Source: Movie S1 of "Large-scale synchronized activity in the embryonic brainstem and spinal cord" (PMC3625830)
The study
The authors review work on spontaneous neural activity in the brainstem and spinal cord of chick, rat and mouse embryos, mostly from electrical recordings and from calcium or voltage-sensitive dye imaging. They also discuss how this activity relates to the behaviour of the embryo.

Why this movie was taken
It illustrates the behavioural side of the topic in an intact embryo. It shows one chick embryo at E6 (six days of incubation), filmed in ovo. The view is a single colour panel, with the embryo seen through an irregular opening in the eggshell; pencil marks are visible on the shell. No fluorescent marker, dye, drug or experimental stimulus is mentioned, and colours appear to be natural. The paper does not name the structures visible in the frames. There is no printed clock or scale bar, and the real frame interval and duration are not given. Many frames in the file are repeats (about 454 distinct of 3625).

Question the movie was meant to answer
What motor behaviour, if any, does a chick embryo show inside the egg at this age, in which parts of the body, and with what timing?

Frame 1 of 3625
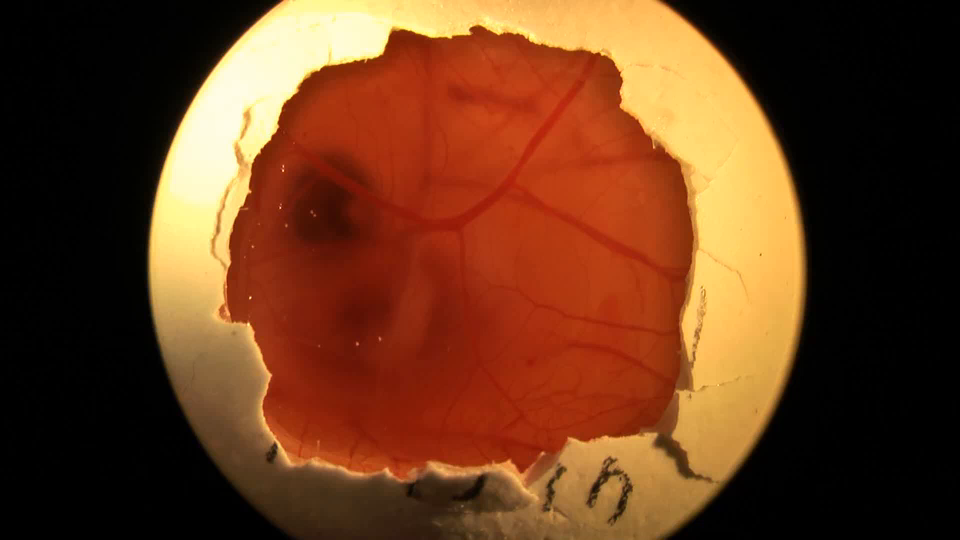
A six-day chick embryo lies in its fluid-filled amnion beneath blood-filled extraembryonic vessels, which carry gases and nutrients between the embryo and its yolk sac and allantois. The heavily pigmented eye, the dark rounded patch beneath a large vessel, marks the head. The pale elongated band further along is probably trunk or a limb bud, and the diffuse dark red area beside it may be heart or liver; overlying membranes and blood blur both.

From other work, motoneurons at this age already innervate muscle, and immature brainstem and spinal networks fire spontaneous bursts without needing sensory input. Recurrent excitation spreads each burst; GABA and glycine also help, because high internal chloride makes them depolarizing. Activity-dependent depression then imposes a pause, so chick movement typically comes in episodes. Trunk bending begins around E3.5 to E4, and limb movement near E6 to E7.

The movie asks whether this embryo moves on its own, with which parts and at what rhythm. Its amnion could confuse the answer, since amniotic smooth muscle also contracts from about this age and can rock an embryo passively; active movement should bend body parts relative to each other. The filled vessels suggest an intact circulation, but one frame cannot show heartbeat or whether the embryo is between episodes.

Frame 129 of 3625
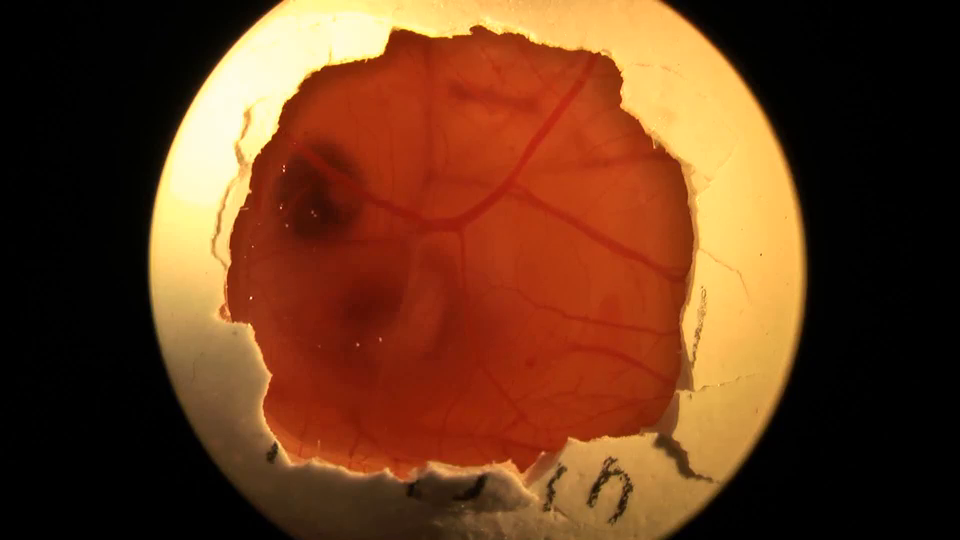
The embryo has begun to move, with head and trunk shifting relative to each other. Until about frame 108 the head only drifts and tilts slightly, as a pale notch at the edge of the eye, possibly the lens region, becomes clearer. Then, by frame 129, the eye shifts outward, away from the trunk, while the dark red region and pale band shift the opposite way and their outlines sharpen, suggesting the body rolls or rises toward the membranes. The large overlying vessels stay nearly fixed, so the egg and shell have not been jogged.

Opposite displacements fit active bending of the neck or trunk, probably axial muscle driven by a spontaneous brainstem and spinal burst. Amniotic contraction remains possible, since squeezing the fluid could also turn a flexible embryo, and a heartbeat could add motion to the dark region but would not easily displace the eye. No separate limb movement can be distinguished, and one shift does not yet establish a rhythm.

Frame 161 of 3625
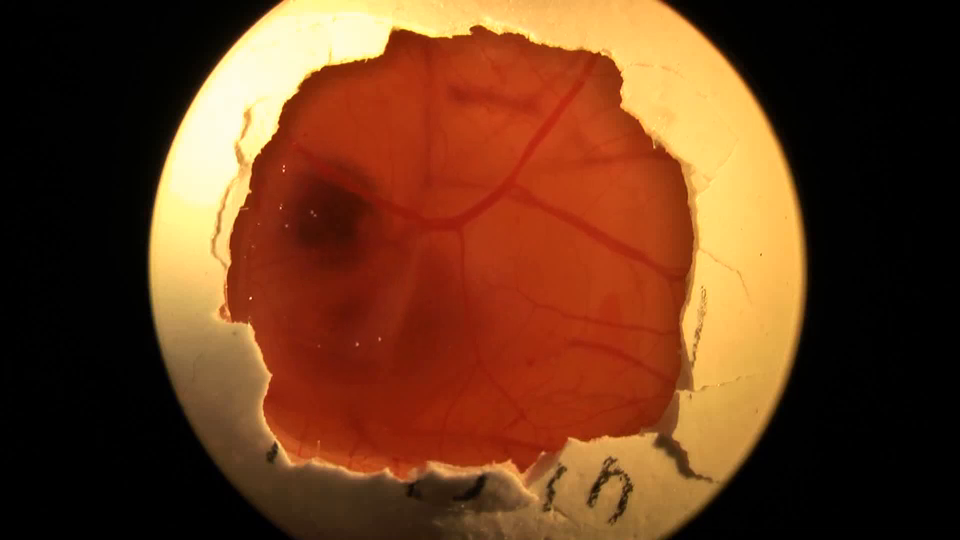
The embryo completes its outward movement and then swings back past its starting posture, so this is more than a simple out-and-back movement. Through about frame 145 the eye stays displaced outward, at most about a third of its own diameter, while a pale disc, probably the lens and pupil, emerges within its pigment. The head is therefore probably still rolling, since eye muscles are unlikely to turn the eye this much at E6. By frame 161 the eye has crossed its original place toward the trunk and the disc is nearly lost. The dark region and the pale band have also crossed theirs the other way, the band narrowing and both blurring as the body turns or sinks from the membranes.

Elastic recoil of neck and trunk should stop near rest, so the overshoot suggests that opposing axial muscles contract as the first burst ends, although momentum in the fluid could add to it. Head and trunk again move oppositely beneath nearly fixed vessels, which favours active bending, but an amniotic squeeze and release remains possible. No independent limb movement is clear.

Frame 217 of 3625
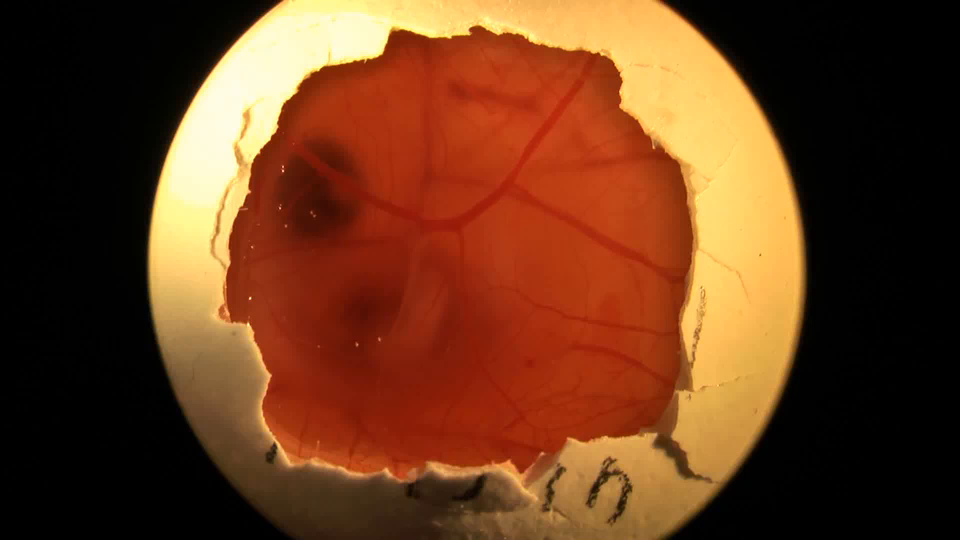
The embryo settles out of its inward overshoot and then starts a second outward excursion, so the movement now repeats. The head is furthest inward at about frames 169 to 176, roughly a fifth of an eye diameter past its starting place, and then drifts back there by about frame 204. Only after that, by frame 217, does the eye swing away from the trunk with its pale notch reappearing, while the dark region and pale band shift the opposite way. The band widens and sharpens, with fine lines now visible along it, so the body is probably rolling or rising toward the membranes again.

The slow drift and the quick swing probably have different drivers: recoil or fading muscle tone first, then a new axial motor burst, perhaps the next cycle within one episode. Repetition alone does not favour a neural origin, because amniotic muscle also contracts rhythmically. The main vessels hold still, yet finer vessels over the trunk shift and fade slightly, so membranes deform locally, either pushed by the embryo or pulled by the amnion. The pale band moves largely with the body, giving no clear sign of an independent limb movement.

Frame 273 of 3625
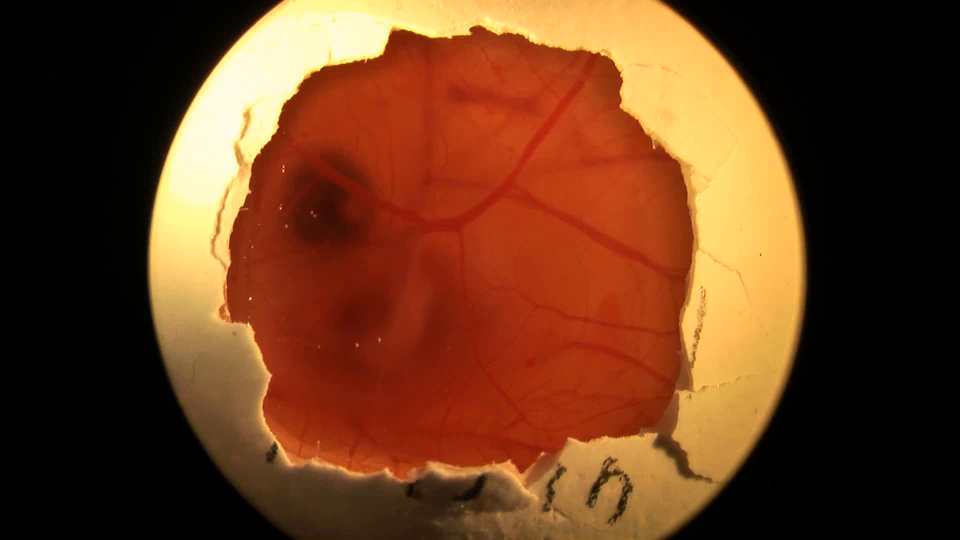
The embryo's second excursion tops out and gives way to a slower return that stops close to rest, without the overshoot of the first. The trunk turns first: the pale band is already shifting back and blurring by about frame 225, while the eye is still moving sideways to its outward limit. By frame 236 the pale disc, probably lens and pupil, stands out in the eye's pigment, much as it did late in the first excursion. The head makes most of its sideways return after that, settling by about frame 265. The disc dims somewhat but stays visible, unlike the first return, when it was nearly lost.

The gentler return suggests axial muscle relaxing gradually, or residual tone holding the neck as the motor burst wanes; passive settling in amniotic fluid would look similar. Trunk and head returning out of step modestly favours bending along the neck over rigid whole-body rocking, but does not exclude amniotic squeezing or a head that simply lags in fluid. The two cycles differ in speed and extent, so the rhythm is not yet regular, and no separate limb movement is visible.

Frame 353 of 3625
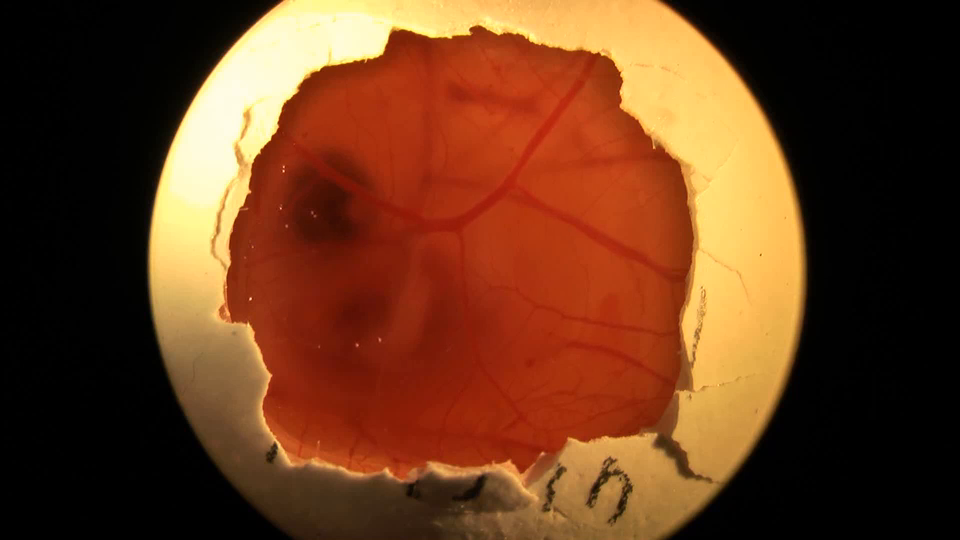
The embryo goes mostly quiet, but a small movement of the trunk interrupts the rest. Head and trunk hold still until about frame 295. By about frames 302 to 309 the pale band shifts back toward the dark region by over half as far as in the first overshoot and blurs, and the dark region fades. The eye moves the same way as in the earlier return, toward the trunk, but only by less than a tenth of its diameter. The trunk is nearly back by frame 330, and the embryo is quiet again to frame 353. The dark region moves and fades together with the band, so the body is probably rolling or sinking slightly, rather than one limb moving alone.

A movement that is large in the trunk and small in the head would fit a weak burst reaching trunk muscle more than neck muscle, because depressed circuits may fire only locally. A weak amniotic squeeze on the trunk would look the same. The quiet around it fits activity-dependent depression, but resting amniotic muscle could also explain it. No regular heartbeat cycle is visible, and no independent limb movement can be distinguished.

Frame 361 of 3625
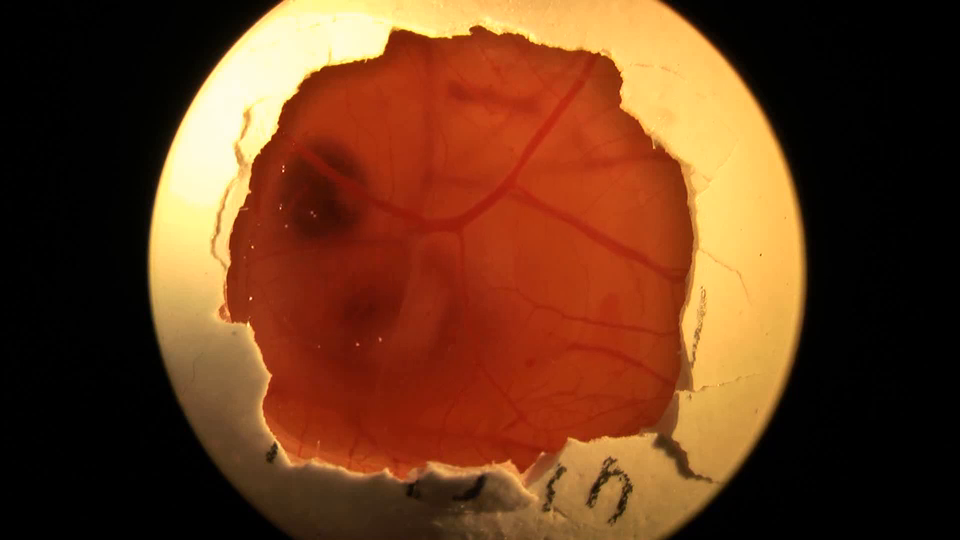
The embryo ends its quiet spell with a third excursion in the same direction as the first two. Right after frame 353 the eye jumps outward, away from the trunk, and its pale notch becomes less distinct, while the dark region and pale band shift the opposite way. The band also widens and its edge sharpens, so the body probably rolls or rises again.

This swing takes about as few frames as the outward swings of the first two excursions, as if many axial motoneurons are recruited almost together each time. That would fit a spontaneous network recovering from depression and firing a new burst. The repeated frames limit how well speed can be judged, and a missing stretch of recording could mimic a jump. The main vessels stay fixed while a fine vessel over the trunk fades, so local membrane deformation and amniotic contraction remain possible. Resuming this soon suggests the quiet was a gap between cycles rather than the end of the bout. No separate limb movement is clear.

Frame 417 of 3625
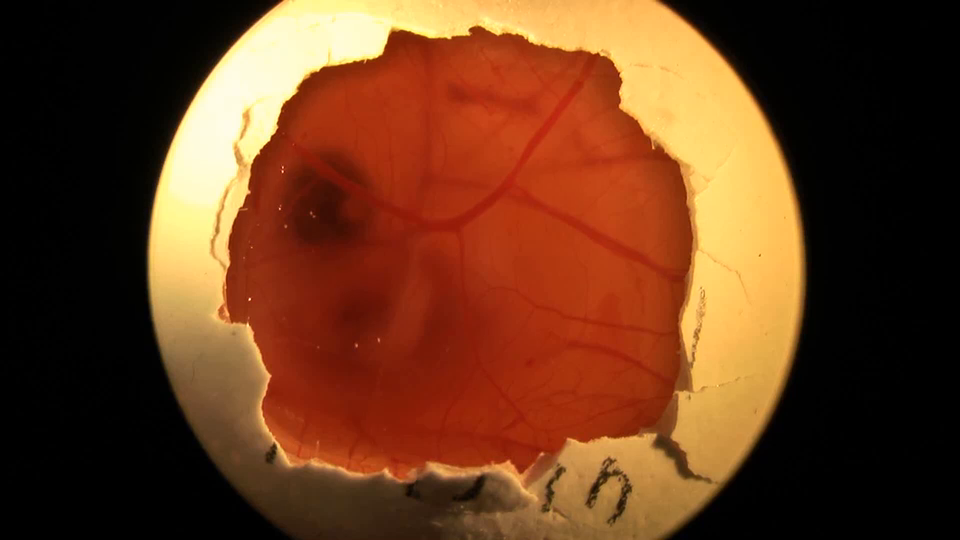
The embryo quickly ends its third excursion and settles into a partly returned posture, so this movement was briefer than the first two. By about frame 380 the eye has eased back toward the trunk, its pale disc has begun to re-emerge, and the pale band has narrowed and blurred, as in earlier returns. From then to frame 417 the eye and dark red region move little while the disc grows clearer, so the head probably rolls slightly after the trunk has nearly stopped.

A brief burst followed by quick relaxation would fit a spinal and brainstem network that fires again before it has fully recovered from depression, but a weak amniotic squeeze could do the same. The new posture, disc visible and band narrow, resembles that of the last pause, so this may be where neck elasticity and amniotic fluid leave the embryo when axial muscle is quiet. The three unequal cycles look irregular rather than metronomic, and no limb moves distinctly from the trunk.

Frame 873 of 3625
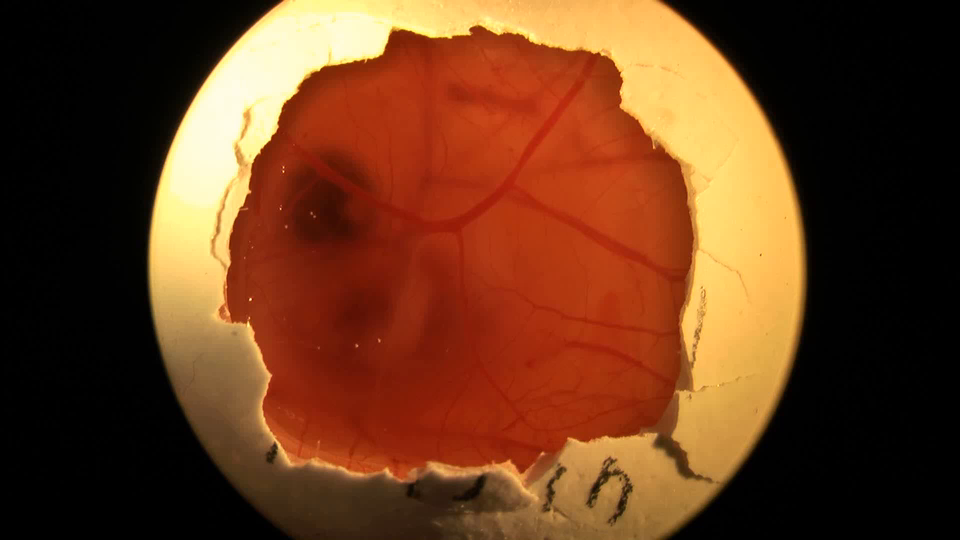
The embryo now rests, with no excursion like the first three evident, so those movements look like a short bout followed by a longer quiet period. Up to frame 873 the eye stays close to its place beneath the large vessel, and the dark red region and pale band keep their positions beside each other. This interval is more than five times the earlier pause, although a twitch as brief as the third excursion could fall between the moments compared.

The embryo is not perfectly fixed. The pale disc loses its sharp rim and becomes more of a notch, and the upper end of the band grows more distinct, consistent with a slight slow roll. Fine vessels over the trunk also fade, so the membranes are probably settling or drifting too.

A long silence after clustered movements fits spinal and brainstem circuits recovering from activity-dependent depression, but resting amniotic muscle would look the same. No limb movement is apparent.

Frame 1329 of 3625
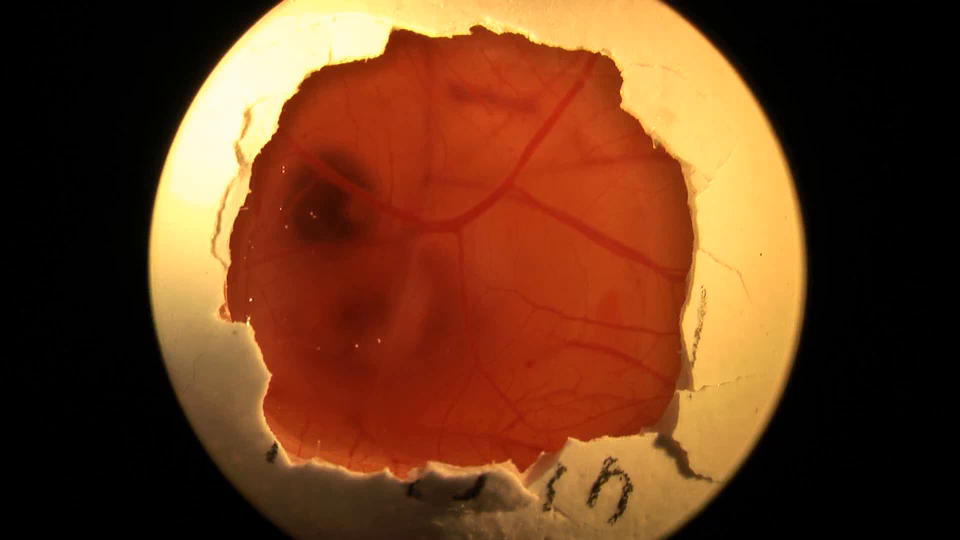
The embryo stays at rest. At each moment sampled through frame 1329, the eye keeps its place beneath the large vessel, and the pale band and dark red region hold theirs, with no head-trunk displacement like the earlier excursions. The apparent quiet since frame 417 is now over three times as long as the whole three-movement bout, though a brief twitch between sampled moments could be missed.

Grouped movements followed by a long rest fit episodic motor output, in which depressed spinal and brainstem synapses probably recover slowly before another burst can spread. The amnion shows no visible contraction either, so the stillness cannot tell neural silence from resting smooth muscle. No heartbeat cycle or limb movement can be made out.

The fine vessels over the trunk sharpen again in the same places while the embryo stays still, so their earlier fading may have been image quality and is weak evidence for membrane drift or deformation.

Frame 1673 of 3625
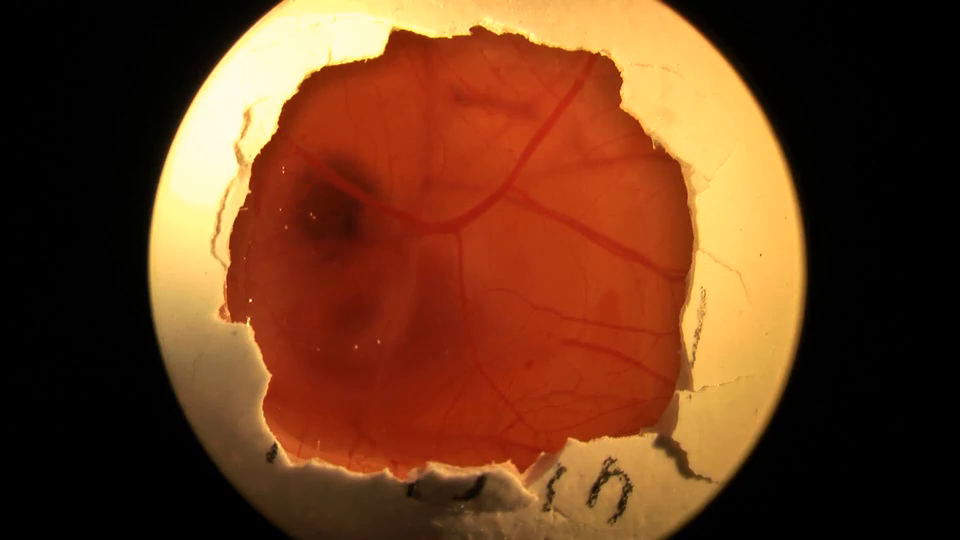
The embryo ends its long rest and starts moving again, now swinging both ways. It holds its resting posture to about frame 1604. By frame 1616 the eye has shifted outward, away from the trunk, while the pale band moves the other way, widens and sharpens, as in the earlier excursions. Head and trunk come back close to rest by about frame 1639. The trunk then swings abruptly past its own resting place, the band narrowing and blurring, and the eye follows toward the trunk with its pale notch nearly lost. By frame 1673 the head is just beginning to ease from this posture.

Activity returning after such a long quiet fits spinal and brainstem synapses recovering from depression until another burst can spread. Elastic recoil should end near rest, whereas here the inward swing starts as a separate, sharp step from near rest. That favours opposing axial muscles contracting in turn, probably those on the other side of the neck and trunk, and it repeats the overshoot of the first bout. Amniotic rocking could also swing the embryo past rest, however, and the main vessels remain nearly fixed. No separate limb movement is clear.

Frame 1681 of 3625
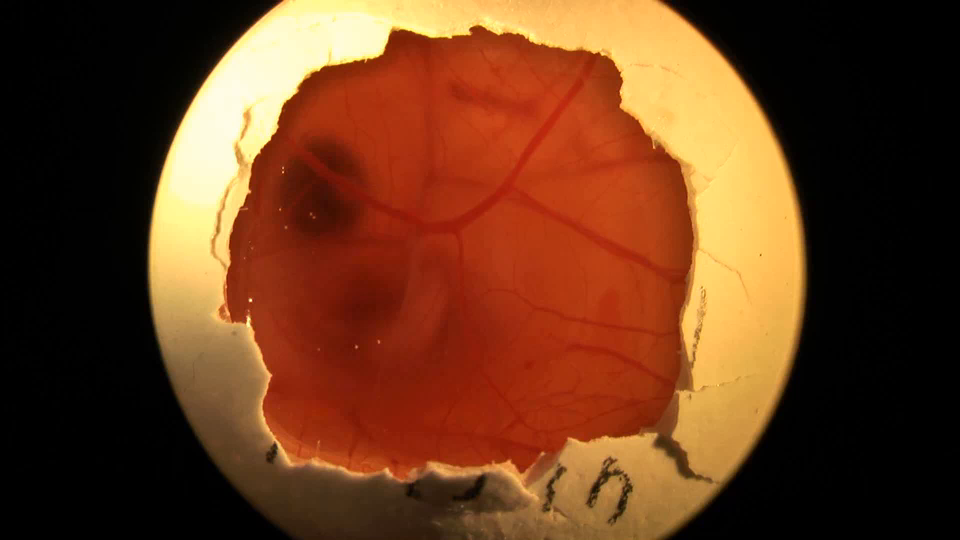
The embryo reverses sharply into another outward excursion, so this bout now swings out, in and out again. By frame 1678, only five frames after its inward overshoot, the eye has already moved away from the trunk. The dark red region and pale band have shifted the other way, and the band has widened into a distinct curved form with a rounded upper end. Little changes from there to frame 1681, so the swing is much faster than the inward one before it.

Recoil from the overshoot may help, but the band's breadth and sharpness match earlier outward excursions rather than rest, favouring a new axial contraction, perhaps many motoneurons recruited together. Alternating drive to opposing muscles is a plausible guess. A recording gap could exaggerate the speed.

The main vessels stay put while a fine vessel over the trunk fades, so a sudden amniotic squeeze remains possible. The band could be a limb bud, but it still moves with the body.

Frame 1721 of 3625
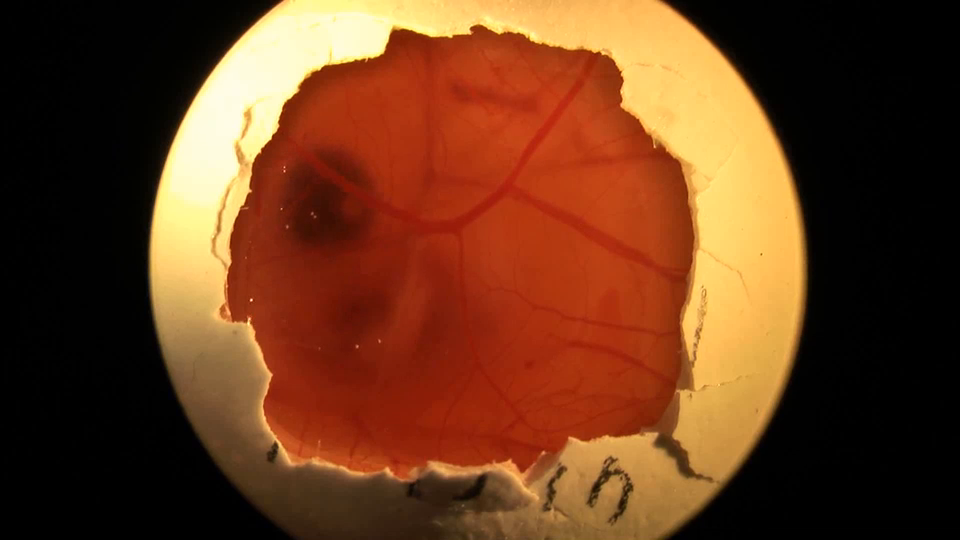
The embryo finishes its outward swing and relaxes, with head and trunk out of step. The head first keeps going: by frame 1688 the eye has moved farther from the trunk and its pale notch, probably the lens region, has opened abruptly, so the head is rolling as well as bending. The eye peaks around frames 1694 to 1701, then drifts steadily back toward the trunk through frame 1721. Meanwhile the pale band is already blurring by frame 1694, while the eye is still near its outward limit, then narrows and loses its rounded upper end, probably as the body rolls or sinks away.

This lag favours axial bending, with neck and trunk muscle active or relaxing at different times, over rigid rocking by the amnion. A flexible head carried on by momentum or fluid could lag too. The smooth return suggests waning drive and recoil, without another sharp contraction. The fine vessel over the trunk sharpens again, as expected if the embryo's rise had locally disturbed the membranes. No separate limb movement is clear.

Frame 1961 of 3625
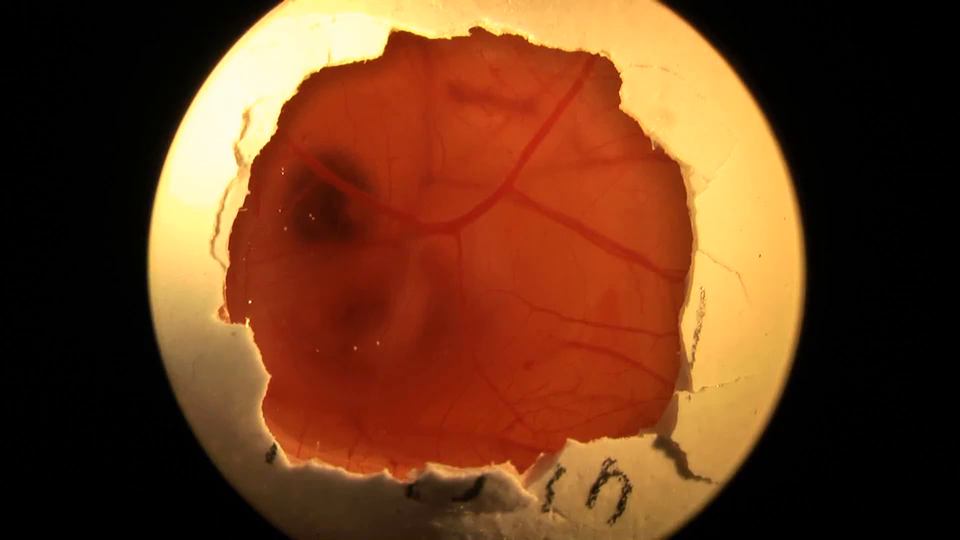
The embryo makes small trunk movements and then falls quiet, so its second bout has probably ended. By about frames 1730 to 1737 the pale band shifts back past its resting place, more than half as far as in the overshoot, and the dark region fades, while the head barely moves. A second, smaller dip near frames 1758 to 1765 also carries the eye slightly toward the trunk. Head and trunk are settled by about frame 1786 and show no further displacement through frame 1961. The shell shifts very slightly with everything else by the end, so that part is not embryo movement.

These after-movements resemble the small trunk movement late in the first bout. Waning bursts may reach trunk muscle more than neck muscle, though gentle amniotic squeezing of the trunk could do the same. Band and dark region change together, so this is probably body roll rather than one limb acting alone. Two groups of swings, each followed by stillness, strengthen the case for episodic motor output, with depressed spinal and brainstem synapses then recovering. Resting amniotic muscle would make the quiet look the same.

